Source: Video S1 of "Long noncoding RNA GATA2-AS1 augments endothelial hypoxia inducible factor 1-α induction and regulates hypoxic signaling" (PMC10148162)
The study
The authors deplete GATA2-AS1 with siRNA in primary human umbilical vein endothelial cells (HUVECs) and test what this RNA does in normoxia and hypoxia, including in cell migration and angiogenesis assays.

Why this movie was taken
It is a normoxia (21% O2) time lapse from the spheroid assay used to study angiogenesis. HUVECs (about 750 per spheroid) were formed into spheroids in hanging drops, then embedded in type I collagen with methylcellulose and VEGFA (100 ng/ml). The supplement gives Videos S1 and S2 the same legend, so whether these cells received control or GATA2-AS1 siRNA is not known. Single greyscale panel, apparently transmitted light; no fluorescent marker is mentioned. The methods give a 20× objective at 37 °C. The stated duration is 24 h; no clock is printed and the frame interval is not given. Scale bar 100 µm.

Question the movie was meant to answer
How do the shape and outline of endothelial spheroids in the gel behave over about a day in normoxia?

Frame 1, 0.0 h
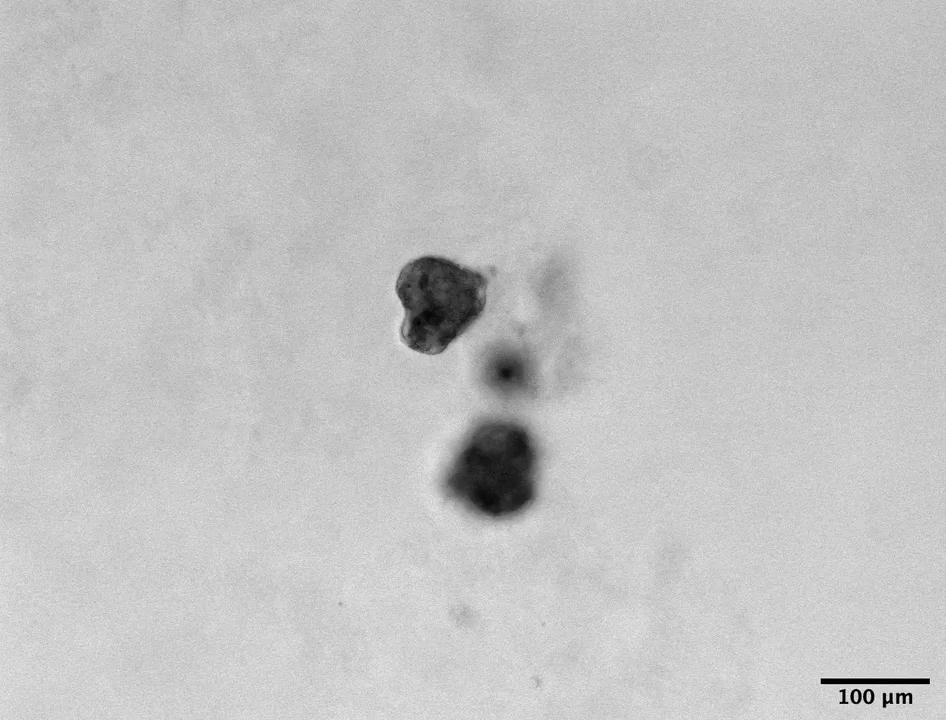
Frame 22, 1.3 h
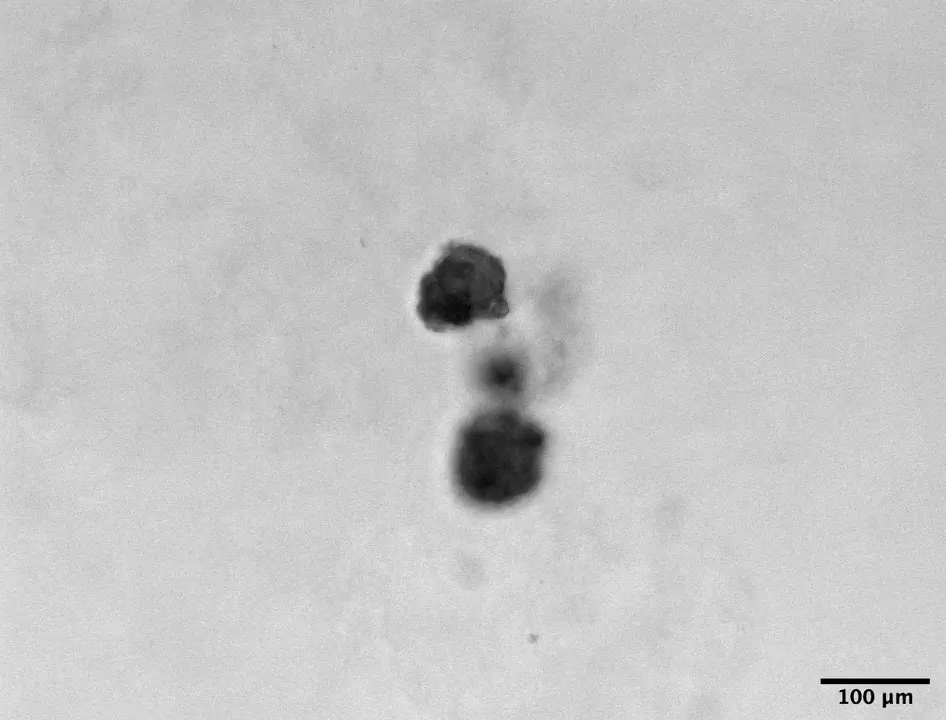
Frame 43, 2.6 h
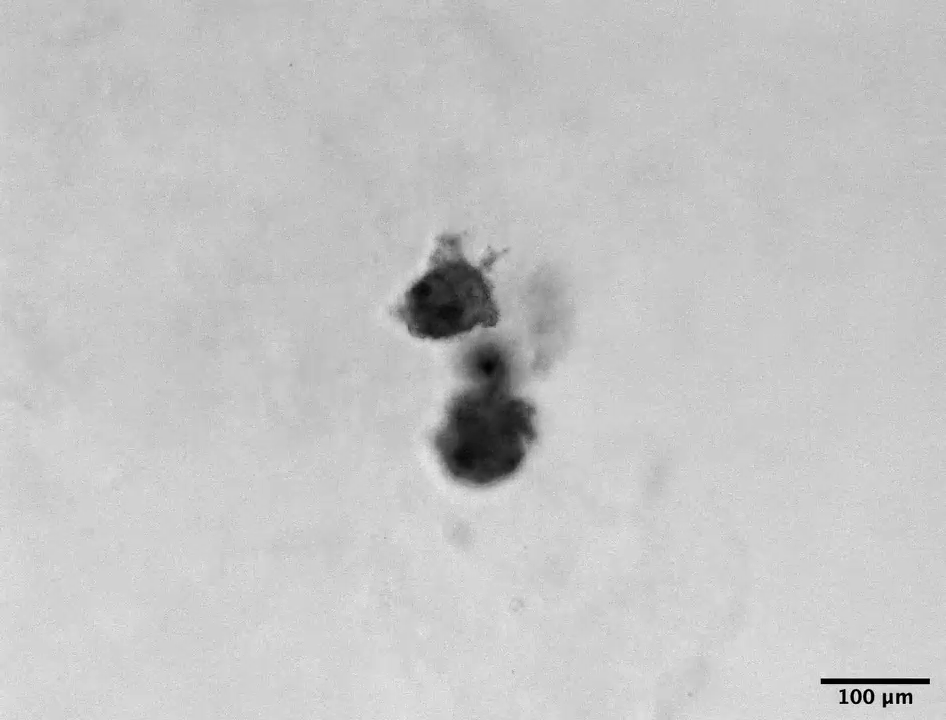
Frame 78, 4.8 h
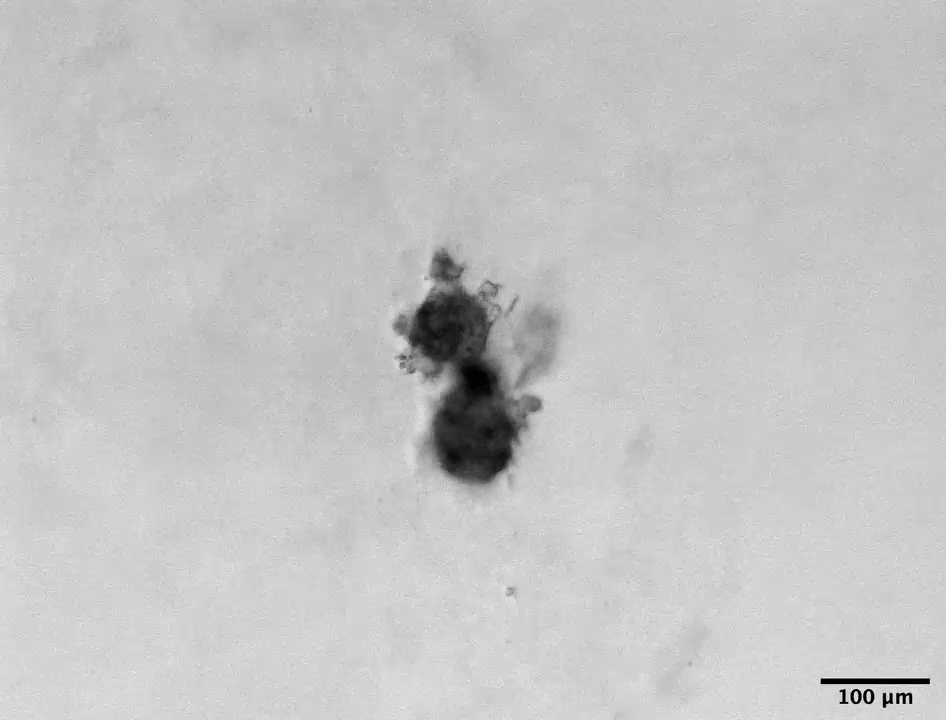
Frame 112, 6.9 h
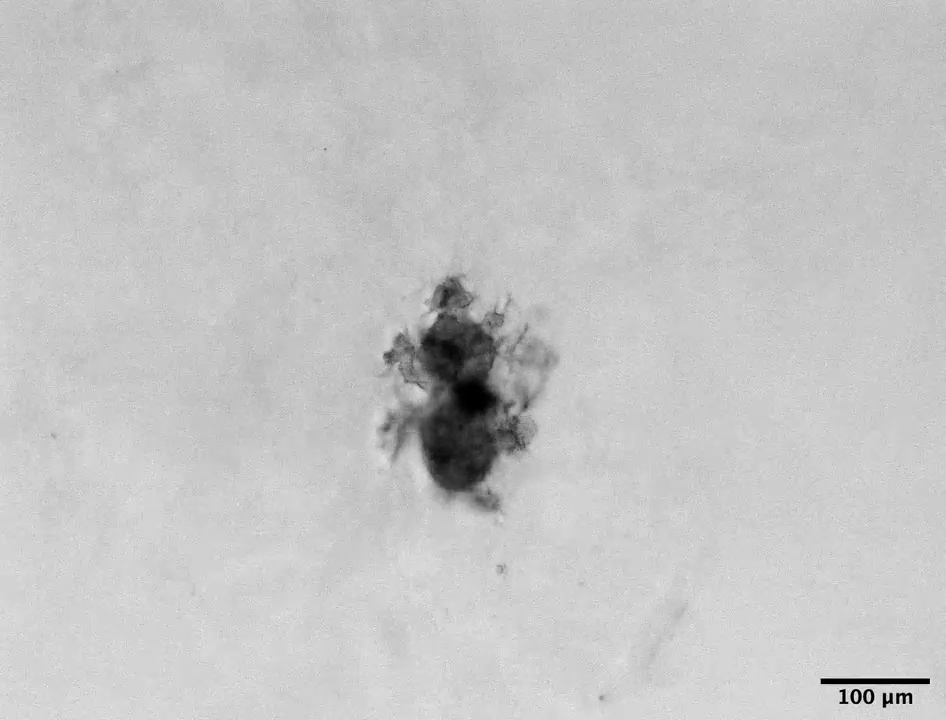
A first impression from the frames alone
Gel contraction and approach of the aggregates begin before, and largely outpace, visible invasion. Seen: gel specks and texture move inward by about 7 µm from several sides before any sprout appears. The core centres go from about 165 to about 100 µm apart by 4.8 h, while processes are only 25–40 µm long. Approach then slows as the processes become longer and more branched. Known: cells can contract collagen through integrins and actomyosin, and other spheroids do so before migrating. Inference: the intact aggregate surface, not the later sprouts, may generate most of the pull, so matrix tension would come before invasion and could guide it. Whole-gel shrinkage or late gelation at 37 °C could contribute.

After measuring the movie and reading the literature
Gel moves inward before endothelial clumps visibly sprout
In two of two movies of human vein endothelial cell clumps in collagen, the surroundings drift inward before clear sprouts are seen, but in the one movie with two clumps they come together mostly after the first protrusions appear, the cause is untested, and early gel contraction is already known around tumour spheroids.

What would decide the cause, a cell-free gel, fixed spheroids or myosin block, does not exist for this experiment, and the one localisation test available failed early: in 0 of 2 movies is the convergence before 2.6 h centred on the cells. What follows is therefore mostly about timing.

In 2 of 2 movies the surroundings move inward before clear sprouts. In S1, from 0 to 1.31 h, the lower field moves up about 43 px while the top barely moves and the left moves inward, about 40 µm of convergence. This rests on 44 usable windows of 288, and the right field moves up rather than in. The method recovers a synthetic 1% shrink, and strain is negative from the first interval. In S2, 3 of 3 tracked objects approach the core; a crescent of debris goes from 182 to 143 µm in 1.31 h and to 67 µm by 4 h. S2's core is bumpy and blurred then, so small protrusions cannot be excluded.

Approach of the cores, seen in one pair, is later. Separation goes 168, 172 (0.5 h), 163 (1.31 h), 102 µm (4.8 h). Thin protrusions are clear at 1.56 h. Only 7-13% of the approach precedes them. The 66 µm approach exceeds the reader's 25-40 µm process length, which I did not remeasure. 'Before invasion' fits the gel, not the cores.

Gel inflow in S1 at 5.3-8 h equals that at the start and then falls; the cores slow as they come nearly into contact. That smooth surface generates most of the pull is thus not shown.

Cell-driven contraction is my best reading after 1.5 h (0.75): inflow is long-range, and in S1 at 2.6-8 h its centre is on the aggregates. S2 counts against: its centre is off the cells in 3 of 3 windows, uniform shrinkage fits several intervals better, and inward speed is lowest near the core. The first 1.3 h is a coin toss (0.5): Methods place 6 h at 37 °C after plating, so the gel may have been setting, and S2 shows depth change.

The source paper counts sprouts and does not mention gel movement (Figure 7; text; mmc7). Collagen contraction before invasion, by surface cells, was shown around CT26 spheroids with laser cutting and paired spheroids (PMC4896628); early displacement is also in PMC7192581 and PMC11069407. What is left as new is an uncontrolled endothelial example. Knockdown status is unknown, so nothing follows about GATA2-AS1.

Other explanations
1. Late gelation, bulk shrinkage, settling or flow of incompletely set gel: about 0.45 as main cause of the first 1.3 h, about 0.2 later. For: Methods give 6 h at 37 °C after plating then 18 h, so a 24 h movie may start near plating (inference). In S2 core sharpness falls from 16.6 to 6.2 while the crescent stays defined, until a refocus at 1.56 h. Early centre unlocalised in 2 of 2 movies. Against: convergence continues for hours, and in S1 the 2.6-8 h centre is on the cells.
2. Protrusions rather than the smooth surface pull the cores together: about 0.5, not separable here. For: 87-93% of the approach follows; gel inflow at 5.3-8 h equals the start. Against: gel inflow is already present before clear protrusions.
3. Stage drift, focus or magnification as sole cause: below 0.05. Translation was fitted separately; top and bottom move differently; separation is drift-free; 40 µm is too large for a focus-related magnification change (inference).
4. Aggregate rounding or compaction alone: below 0.1. The upper core's area falls only 5123 to 4669 µm2 by 2.6 h while centres close by 34 µm.
5. Projection: part of the approach may be in depth. The dark body in the gap and the ghost at right start out of focus and sharpen later; 3D separation is unknown.

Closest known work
Nearest: PMC4896628 (opened), CT26 cancer spheroids in collagen. It has a section titled 'Cell-induced collagen contraction precedes invasion': contraction starts immediately after seeding, invasion at 9-12 h, surface cells named as source, laser cutting reduces invasion, paired spheroids show migration between them. Same: timing of gel contraction, proposed source and guidance. Differs: tumour cells, direct tests. What is left as new here: only an uncontrolled endothelial example in two movies.
PMC7192581 (opened): tumour spheroids; inward brightfield PIV fields, displacement during polymerisation, about 200 µm displacement and over 50% strain. Differs: tumour cells, gel set for 60 min.
PMC11069407 (opened): glioblastoma spheroids; far-field matrix contracted before migration, explained by surface tension, adhesion and poroelasticity.
PMC13768457 (opened): MDA-MB-231; inward landmarks beyond 500 µm, tied regionally to protrusion emergence, closer to the core approach here.
PMC4773852 (opened): tumour spheroids orient collagen remotely and guide endothelial spheroids.
PMC11711618 (opened): endothelial spheroids in fibrin, 1-3 µm displacements around sprouts; no pre-sprout contraction in passages read.
PMC7854660 (opened): passages read did not bear on timing. PMC7345655, PMC6946139, PMC4763258: search listing only.
Korff and Augustin 1999 (matrix tension and sprouting between endothelial spheroids): recalled only, not found in the search.

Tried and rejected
Threshold segmentation of cores failed once the middle body merged with the lower core; replaced by disk fits with overlays. PIV across focus changes had too few matches (frames 5-22, n 13). Intervals in codec-smoothed frames (about 0) were not counted as absence of motion. Decay with distance does not settle local versus bulk: constant fits slightly better in S1, linear in several S2 intervals. Centre fitting is weak: residual differences are small, and stage translation is fitted at the same time. The 24 h clock is nominal; 15 min per image would shorten times about 6% without changing order. Radial profile script failed once, rerun.

